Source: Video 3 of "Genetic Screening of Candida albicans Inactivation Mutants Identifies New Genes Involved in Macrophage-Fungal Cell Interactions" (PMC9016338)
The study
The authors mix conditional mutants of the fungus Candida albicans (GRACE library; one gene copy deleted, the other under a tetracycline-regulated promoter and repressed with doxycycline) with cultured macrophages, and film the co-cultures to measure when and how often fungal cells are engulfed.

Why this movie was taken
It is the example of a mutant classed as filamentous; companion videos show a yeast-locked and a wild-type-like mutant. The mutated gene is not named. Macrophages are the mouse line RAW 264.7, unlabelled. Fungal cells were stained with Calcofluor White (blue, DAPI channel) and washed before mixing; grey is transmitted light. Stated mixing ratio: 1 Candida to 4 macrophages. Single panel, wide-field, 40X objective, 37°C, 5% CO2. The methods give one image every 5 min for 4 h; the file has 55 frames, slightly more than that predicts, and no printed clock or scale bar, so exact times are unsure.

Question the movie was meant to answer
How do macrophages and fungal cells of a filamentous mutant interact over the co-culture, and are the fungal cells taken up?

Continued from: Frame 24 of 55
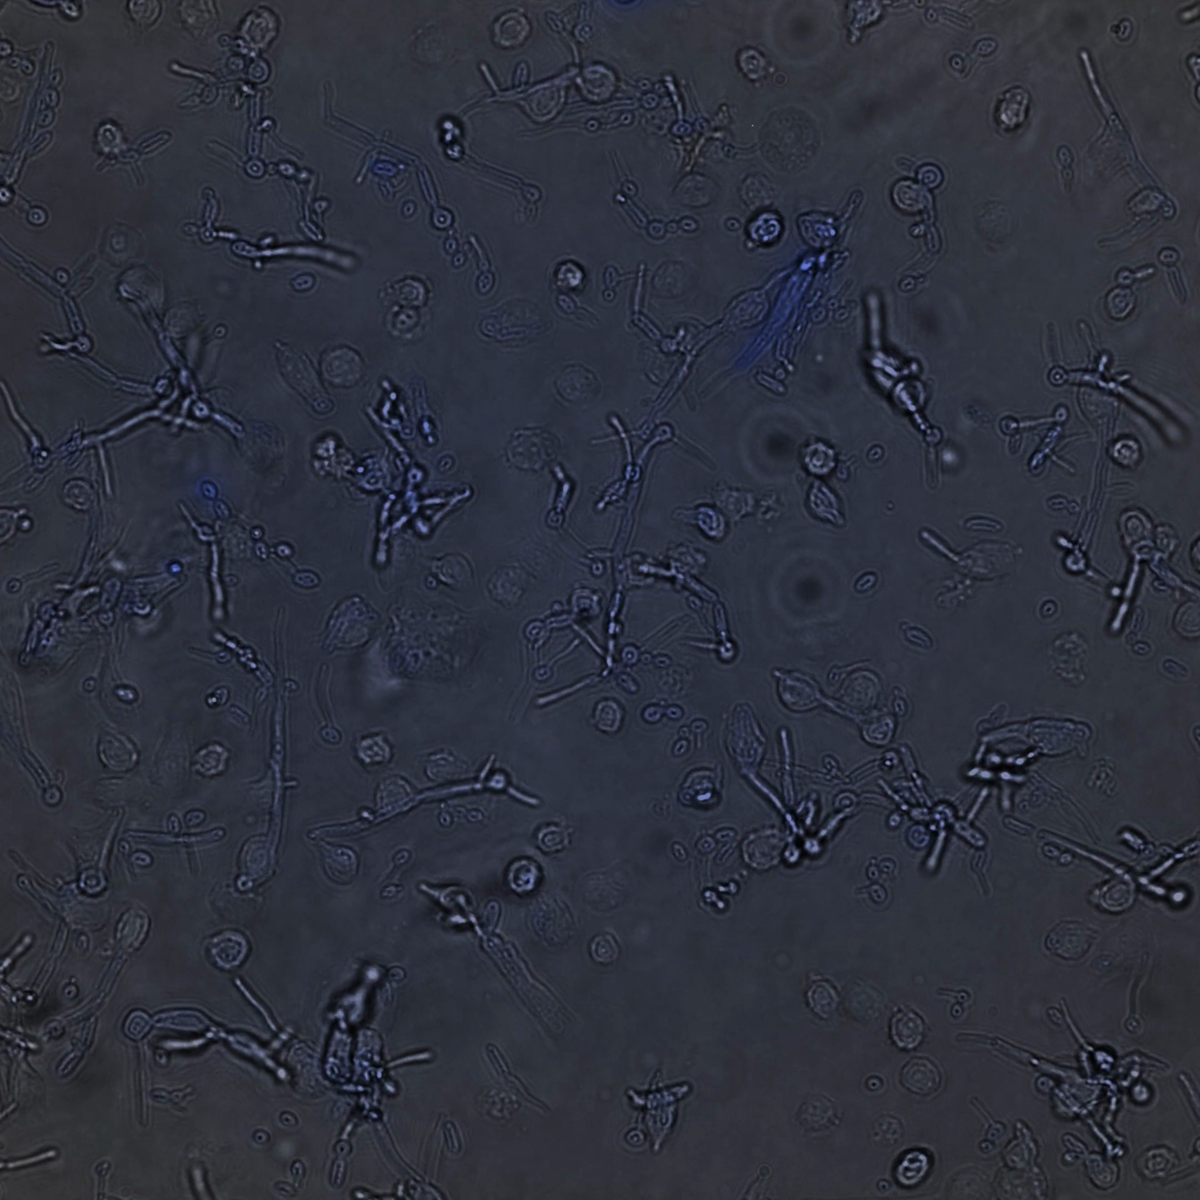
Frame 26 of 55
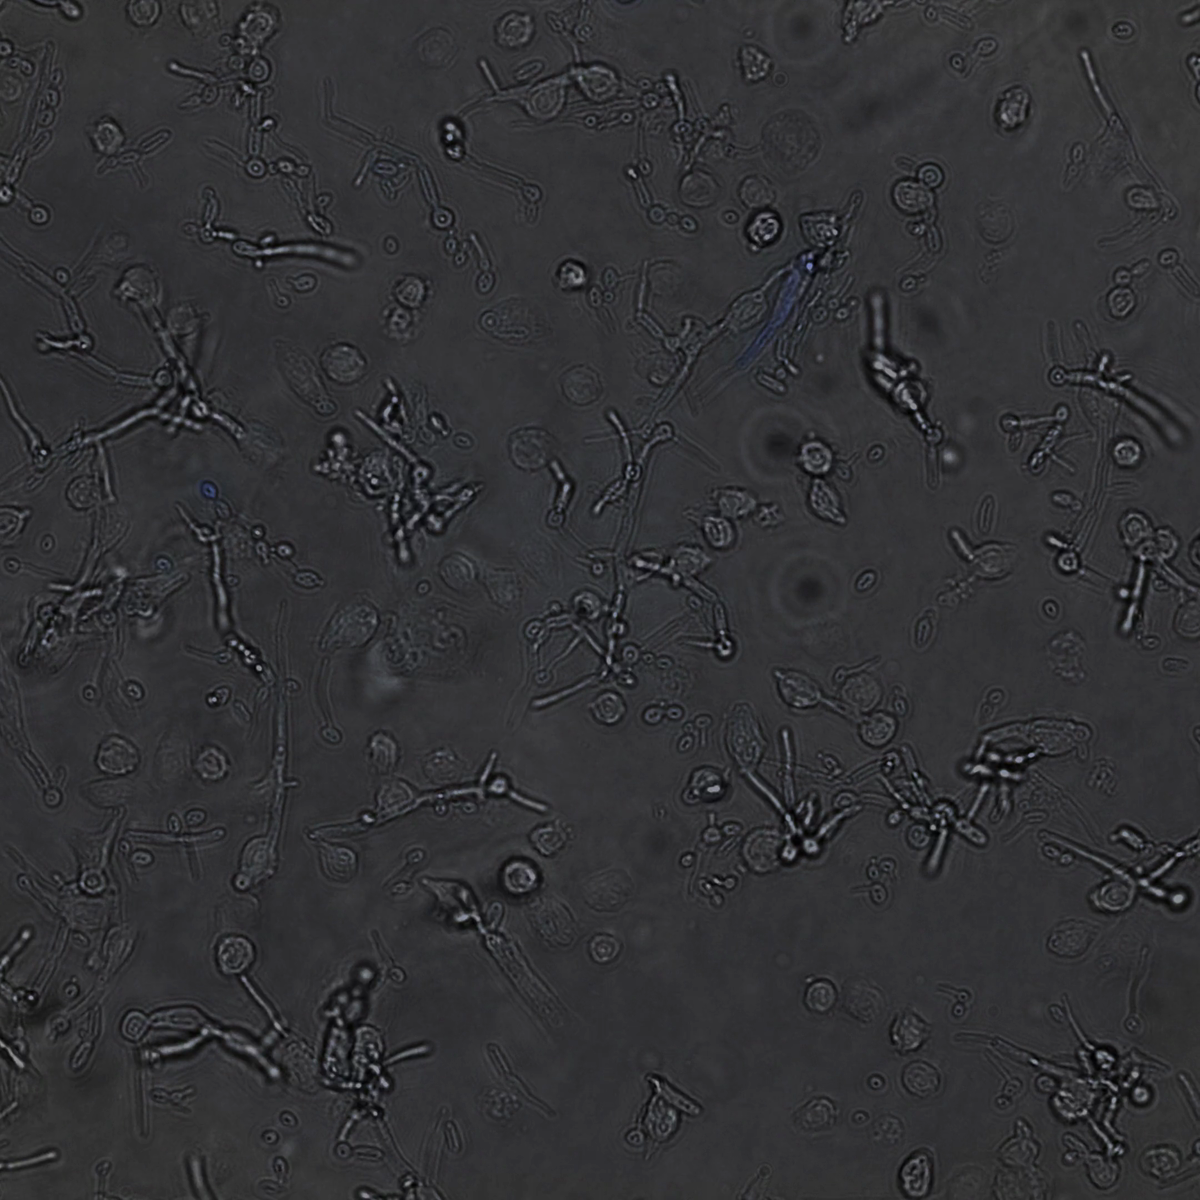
A growing fungal tip meets a macrophage, while other macrophages keep turning the small pieces they hold. The curved filament above the nearly horizontal one is the germ tube of a yeast-form cell; its tip closes the last gap to the macrophage beside the large flattened cell, which has smoothed into a teardrop. This tip-first attachment is therefore made at least partly by fungal growth, and its mother cell remains exposed.

In the clump left of centre, the grape-like macrophage puts out larger, clearer lobes, consistent with blebbing, while a second macrophage stays wedged among the branches and one straight arm swings out away from it. Near the bottom centre, a macrophage looks more compact as the short filament across its top tilts. Actomyosin pulling is likely, although loose pieces could settle or roll. The bulb on the sleeved filament has not advanced along the shaft.

The inner body in the compact macrophage right of centre stays bright in transmitted light after the Calcofluor signal drops, so part of its brightness is refraction. It persists with the cell, but this does not prove it is an engulfed fungus.

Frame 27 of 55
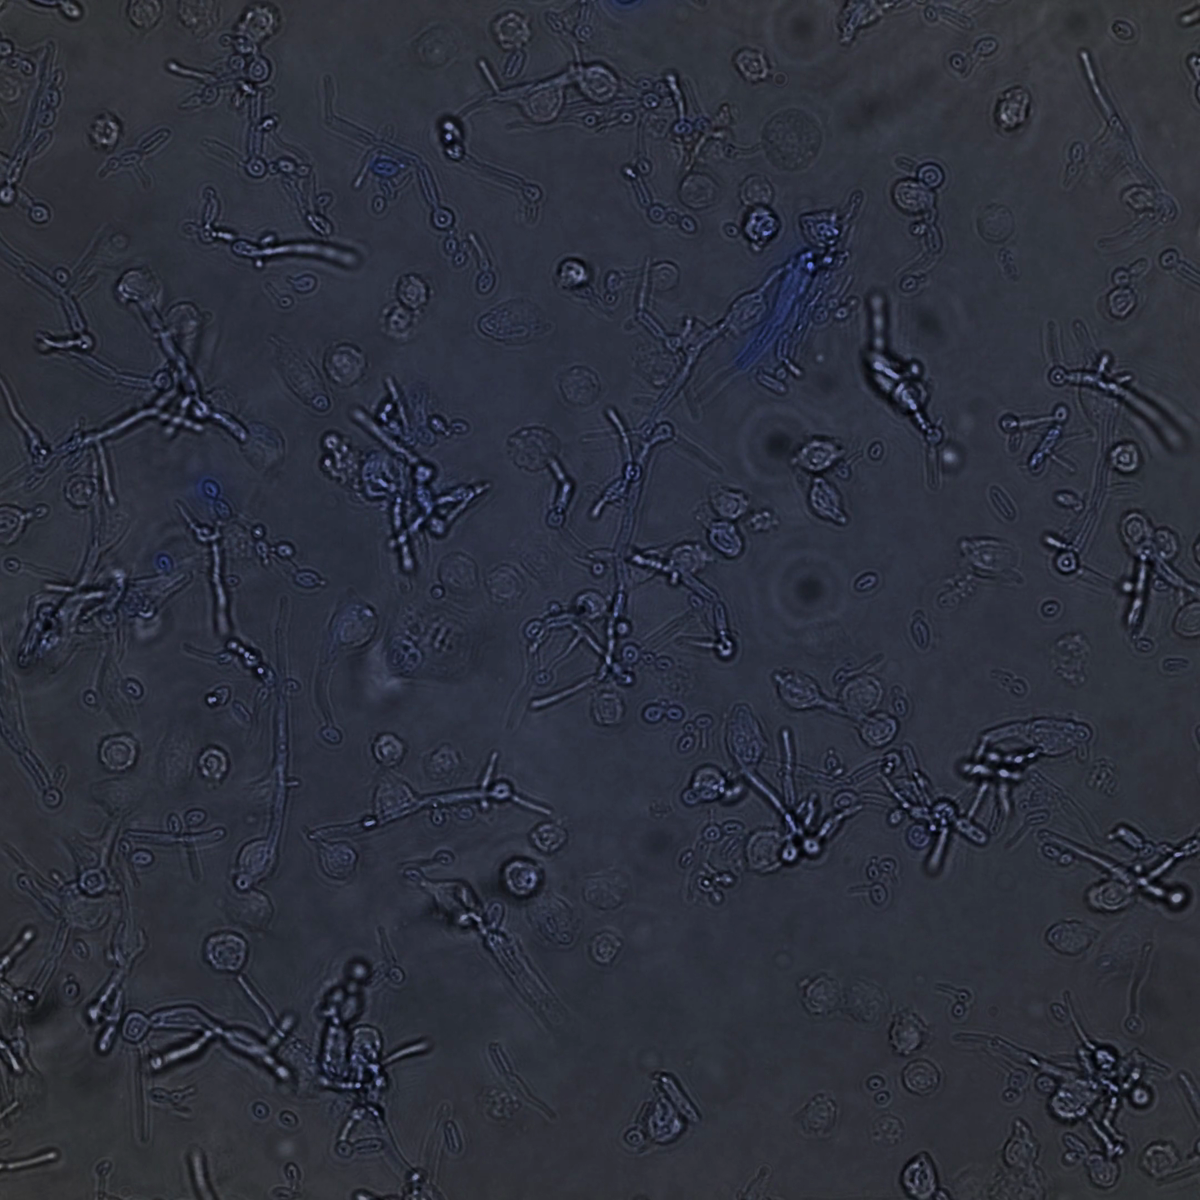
The macrophages keep changing grip on short fungal pieces. To the right, a macrophage that had a short rod projecting from its edge broadens, and the rod no longer stands out. It may have been drawn under or into the cell, but it could have tipped out of focus. Left of the central branched filament, a macrophage holds the tip of a short bent filament whose mother cell stays exposed; the tip had grown up to it, so this too is a tip-first contact. Near the bottom centre, the short filament has swung from the macrophage's top to its side, so it is still being turned.

The tip-first attachment on the curved germ tube holds, and the bulb on the sleeved filament has not visibly advanced. In the compact macrophage right of centre, Calcofluor returns more strongly than in its immediate neighbours as the whole channel rises. That keeps it as a candidate for fungal uptake, although its refractile outline prevents certainty. The cell is also losing its granular cytoplasm and taking on a smooth, kidney-like outline.

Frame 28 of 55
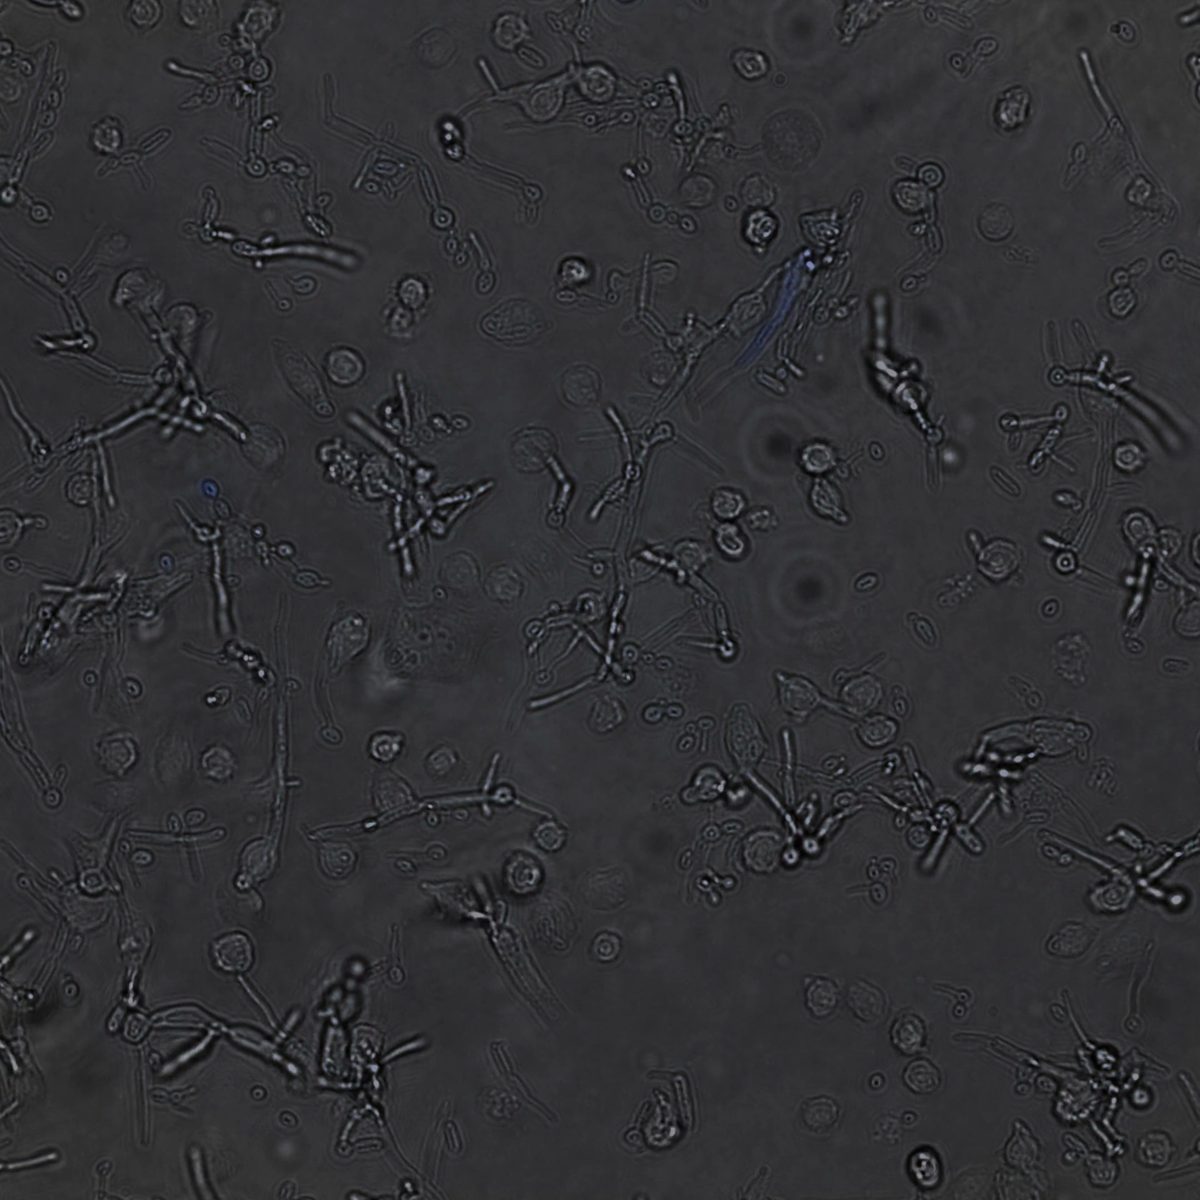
The macrophages are still regripping short fungal pieces rather than enclosing them, and one uptake candidate fails. To the right, the macrophage that had broadened rounds up again and a short rod projects from its upper edge, so the rod had probably tipped or been overlapped, not internalised as I suggested. Near the bottom centre, the short filament now stands more upright beside its macrophage, still outside it.

The tip-first attacker advances slightly: its body has lengthened and tapers onto the curved filament, probably as actin-driven membrane spreads from the tip, with the mother cell still bare. The macrophage on the short bent filament keeps its hold, but its mother cell also stays exposed. At lower left, a tangled clump opens and shifts, probably under traction, although loose pieces could roll.

Right of centre, a lemon-shaped macrophage rounds up within one interval, suggesting that it released part of its adhesion and its cortex contracted. The long sleeve has not visibly advanced.

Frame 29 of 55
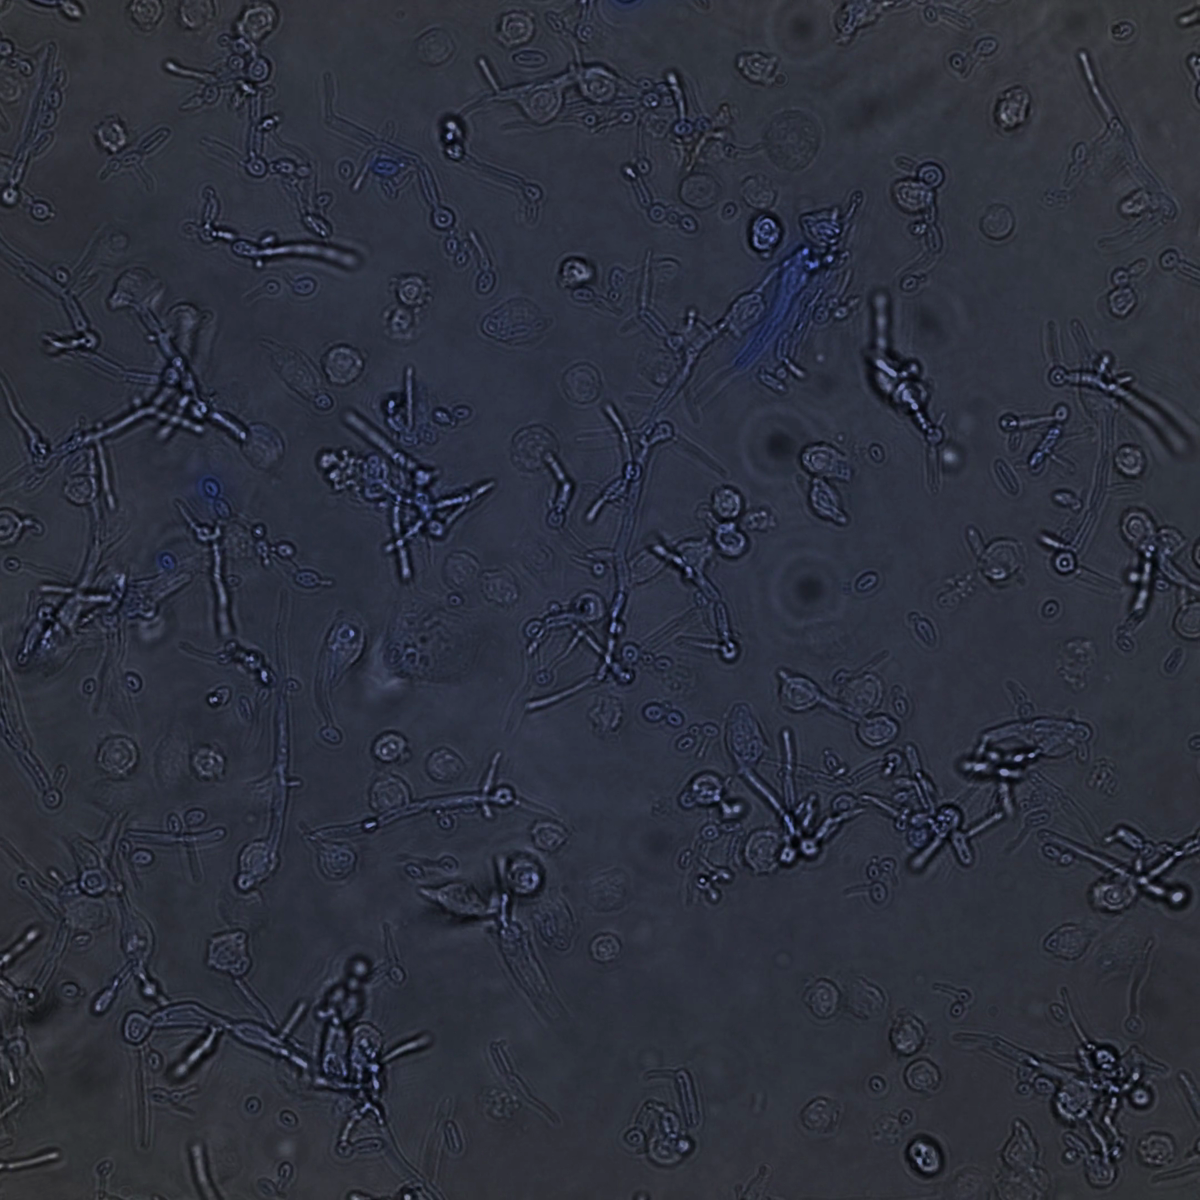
The macrophages are still changing shape and grip within single intervals, without visibly closing over a long filament. On the side branch right of the central filament, the macrophage that sat as a rounded body behind the fungus looks flatter and more angular, and a faint oval outline now lies between the branch and main axis. It has probably pushed a lobe past the branch, although the outline could be a second cell.

The macrophage that rounded up right of centre broadens sideways again, so that contraction was brief. The one with the projecting rod loses its crisp round edge, but the rod stays outside.

At lower left, one fungal arm swings outward, probably through traction or loose rolling. The tip-first attacker holds on without clear advance; a small round body appears inside it, possibly a vacuole or ingested yeast, but brightness cannot decide because the whole Calcofluor channel rose. The long sleeve has not visibly advanced.

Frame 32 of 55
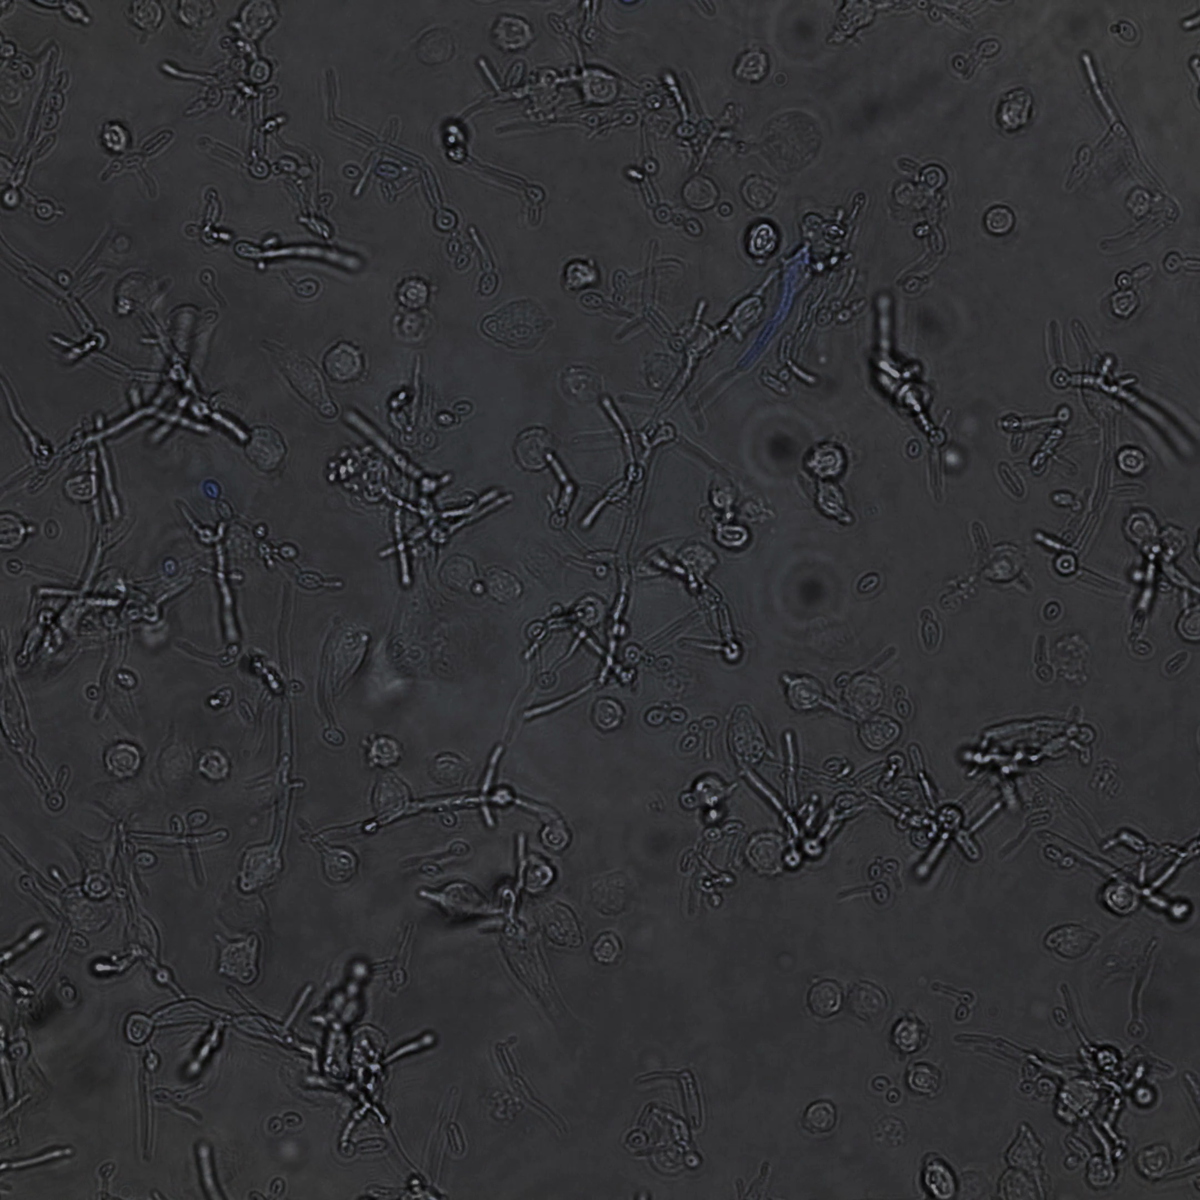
The fungus now grows into contact with another macrophage, while the macrophages keep regripping loose pieces. On the nearly horizontal filament, the slender arm from the mother-cell end has lengthened until its tip meets a rounded macrophage beside it. It has been growing steadily from that wall, so it is almost certainly a fungal branch rather than a pseudopod. Other side arms stand out on both sides of the mother cell, which stays uncovered.

At lower left, a short fungal arm swings from oblique to nearly horizontal beside its macrophage, while near the bottom centre another piece tips upright, consistent with traction on loosely anchored filaments. Right of centre, the macrophage that had broadened rounds up again, so its cortex is still switching between spreading and contraction.

The tip-first attacker has spread farther along the curved germ tube, and the small round body inside it is still there, so an ingested yeast or a vacuole both remain possible. Two oval bodies also persist within the margin of the large flattened cell. The bulb on the sleeved filament has not advanced; the shaft between it and the peg now looks bare. The Calcofluor haze drops abruptly again, which is not biological.

